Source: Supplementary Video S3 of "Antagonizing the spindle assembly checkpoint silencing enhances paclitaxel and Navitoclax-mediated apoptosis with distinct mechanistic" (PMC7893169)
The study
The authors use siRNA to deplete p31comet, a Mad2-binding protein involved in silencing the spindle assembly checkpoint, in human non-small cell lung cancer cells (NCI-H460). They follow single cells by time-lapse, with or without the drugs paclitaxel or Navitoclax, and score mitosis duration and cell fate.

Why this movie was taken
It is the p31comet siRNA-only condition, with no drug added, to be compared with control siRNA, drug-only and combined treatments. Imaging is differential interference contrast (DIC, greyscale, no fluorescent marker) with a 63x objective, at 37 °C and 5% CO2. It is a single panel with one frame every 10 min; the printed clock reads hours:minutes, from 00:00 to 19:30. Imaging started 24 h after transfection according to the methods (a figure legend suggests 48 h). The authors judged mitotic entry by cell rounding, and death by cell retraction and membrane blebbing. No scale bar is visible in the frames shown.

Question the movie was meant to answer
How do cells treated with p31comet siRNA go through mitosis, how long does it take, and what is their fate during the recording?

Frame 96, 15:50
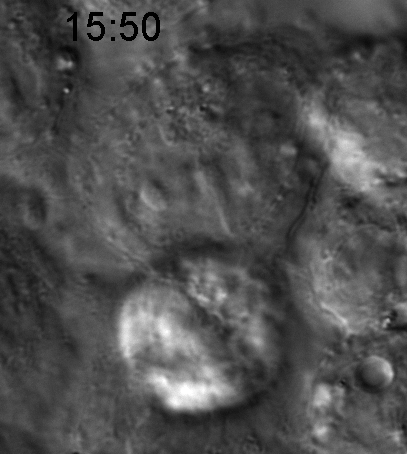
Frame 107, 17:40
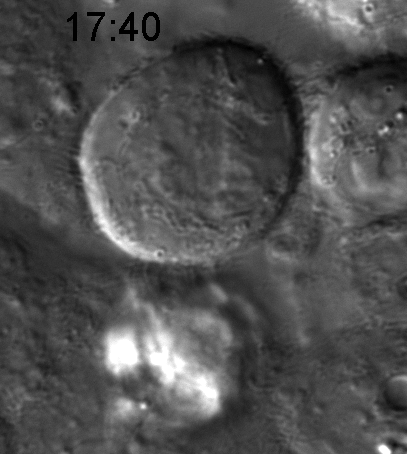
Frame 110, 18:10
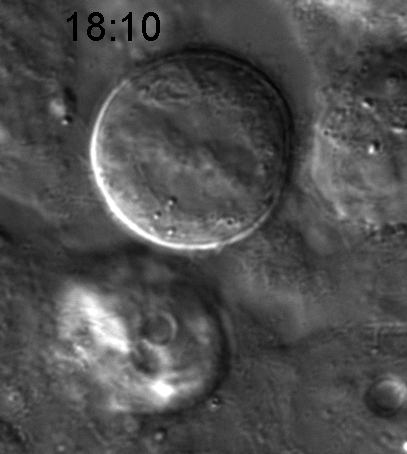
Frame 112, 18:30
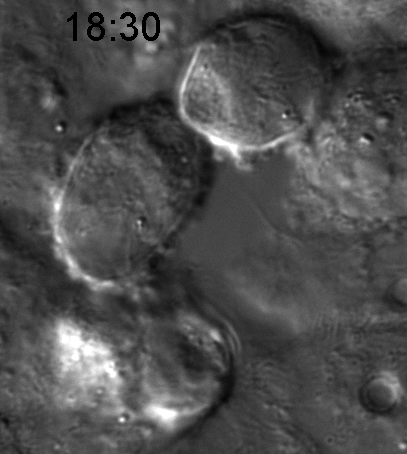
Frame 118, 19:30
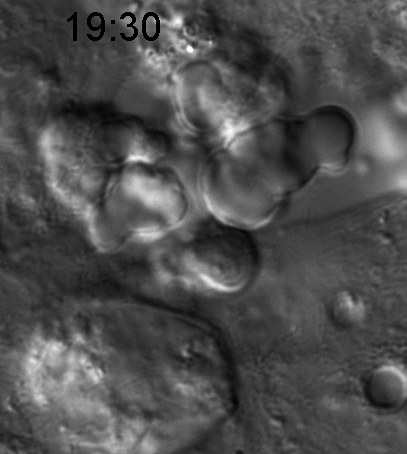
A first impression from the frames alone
Three newborn or young cells erupt into blebs within about 20 minutes, across a family boundary. Seen: the granddaughters furrow by 18:30, show nucleus-like outlines by 18:40 to 18:50 and have smoother margins by 19:10. They then erupt into large organelle-poor lobes by 19:20. The upper-right neighbour, probably born near 15:30, rounds by 19:00 and blebs by 19:10. Known: sister cells often share death timing because they inherit similar levels of apoptotic regulators. Inference: inheritance could time the sisters but not the neighbour. Contact-borne signalling, material released by the first dying cell, mechanical loss of adhesion or local phototoxicity could link all three. The first blebbing cell being the neighbour suggests testing for spread from cell to cell.

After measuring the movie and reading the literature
Two newborn sisters and a neighbour bleb together
In one event among lung cancer cells depleted of p31comet, two sister cells and a touching cell outside their two filmed generations begin violent blebbing within 10 to 20 minutes of each other, and whether death spread between them or merely coincided cannot be told from the movie.

First, what is missing. The claim of linked death needs death intervals compared with shuffled pairs, a long control-siRNA movie under the same light, a death marker and faster frames. None can be had here: there are too few deaths, S1 has four frames, and imaging is unmarked DIC every 10 min. Cause and mechanism are untested.

What is seen is one event. The upper daughter furrows by 18:30; its two daughters pass through ordinary late-division blebbing and are smooth by 19:00-19:10. The upper-right neighbour, flat at 18:50, has retracted by 19:00 and is lobed by 19:10. Both granddaughters are lobed at 19:20. A box measurement shows the neighbour's jump while the flat cell below stays quiet, and finds the clear death at 13:30. It does not date the granddaughters: they move, and texture shows no step, so their onset is read by eye. The neighbour's birth near 15:30 is inferred, since its furrow lies outside the crop, and its older kinship to the sisters is unknown.

For the sisters, shared inheritance is plausible but not strict. Of four clear sister pairs with a death in S3, S5 and S6, two bleb within about 10 min (these granddaughters; S6) and two do not (the S3 daughters; the S5 sisters, 70 min apart). Elsewhere sister death times correlate, and proximity did not explain similar fates (PMC6299096).

For the neighbour, spread rests on one case: it retracts first and touches the right granddaughter. Against it, neither of two cells followed beside the 13:30 death blebbed within 20 min; both divided. Neither of two cells near the S6 deaths followed. Chance figures for an unrelated cell blebbing within 20 min either side run from 5 to 29%, and within 10 min from 2 to 16%. They use guessed rates, and the event was picked afterwards; the low end does not favour coincidence. In S5, under Navitoclax, non-sister deaths follow at about 40 and 30 min, looser than here, so it is not a repeat but shows loose runs of death under another treatment. Shared local stress stays open.

The paper already shows the granddaughters: Fig. 4d arrows mark them at 19:20 and its legend says they die after mitosis. In what I read, the neighbour is not mentioned and only the first daughter to die is scored.

I commit to shared inheritance plus coincidence at about 60%. Triggering by the dying neighbour is not excluded, about 10-15%.

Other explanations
(a) Contact or released-signal spread from the neighbour to the sisters (about 15%). For: order and contact, 1 event. Against: 0 of 2 followed cells beside the 13:30 death and 0 of 2 near the S6 deaths followed within 20 min; a lag under 20 min is short for new death-receptor signalling (inference); the left granddaughter, one cell further away, blebs in the same frame as the right one. Ten-minute sampling cannot order the sisters.

(b) Shared local stress such as light, medium or crowding (about 15%). For: deaths fall late in S3 (first at 13:30) and S5 (corpse by 15:30). Against: the adjacent flat cell under the same light is unchanged. Untestable without a long control-siRNA movie; late death is also what knockdown predicts.

(c) Mechanical pulling by the retracting neighbour (about 5%). The right granddaughter sits against it from 18:30. Not testable in DIC.

(d) The sisters' lobes are exaggerated late-cytokinesis blebbing rather than death (about 4%). Against: margins smoothed at 19:00-19:10 before a second, larger eruption that resembles the 13:30 death. The movie ends too early to exclude it.

(e) Focus, brightness or splice artefact (about 1%): not supported by a check.

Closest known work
Nearest opened: PMC6299096 (passages read). HCT116 under cisplatin: sister apoptosis times correlate (rho about 0.64, 93 pairs), cousins' too (0.38); unrelated cells at similar distances are less alike in fate. Same: sister similarity. Differs: drug, cell line, no minute-scale test of spread. What is left as new here is one neighbour blebbing just before a newborn sister pair, unexplained.

PMC7893169 (source, opened): reports the granddaughters' deaths; lacks the neighbour and any interval analysis.

PMC6303304 (passages read): leukaemia cells under vincristine; sisters' time-to-death strongly correlated. Differs: non-adherent cells in micro-trenches.

Search abstracts only, not opened: PMC5818345, apoptosis-induced apoptosis in the Drosophila wing, the same idea as spread; PMC6959316, antimitotic-treated cells prime others through STING-dependent secretion; PMC8590049, apoptotic stress protects neighbours through FGF, opposite sign; PMC5680572 and PMC6829494, light-triggered bystander death.

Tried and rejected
Field-wide focus, brightness or splice jump: not supported. A rule that a cell beside a dying cell dies within 20 min: failed, 0 of 2 after the 13:30 death. A rule that sisters die together: failed in 2 of 4 clear pairs; in S3 the lower daughter blebs at 13:30 and the upper divides 5 h later, and in S5 the labelled sisters bleb at 23:30 and 24:40. Box measurements as an onset clock for the granddaughters: failed, because the cells move and texture shows no step. Not run: shuffled-pair test (too few deaths), control siRNA under the same light (S1 has 4 frames), death reporter (none), faster imaging (10 min only). Chance estimates are order-of-magnitude only.

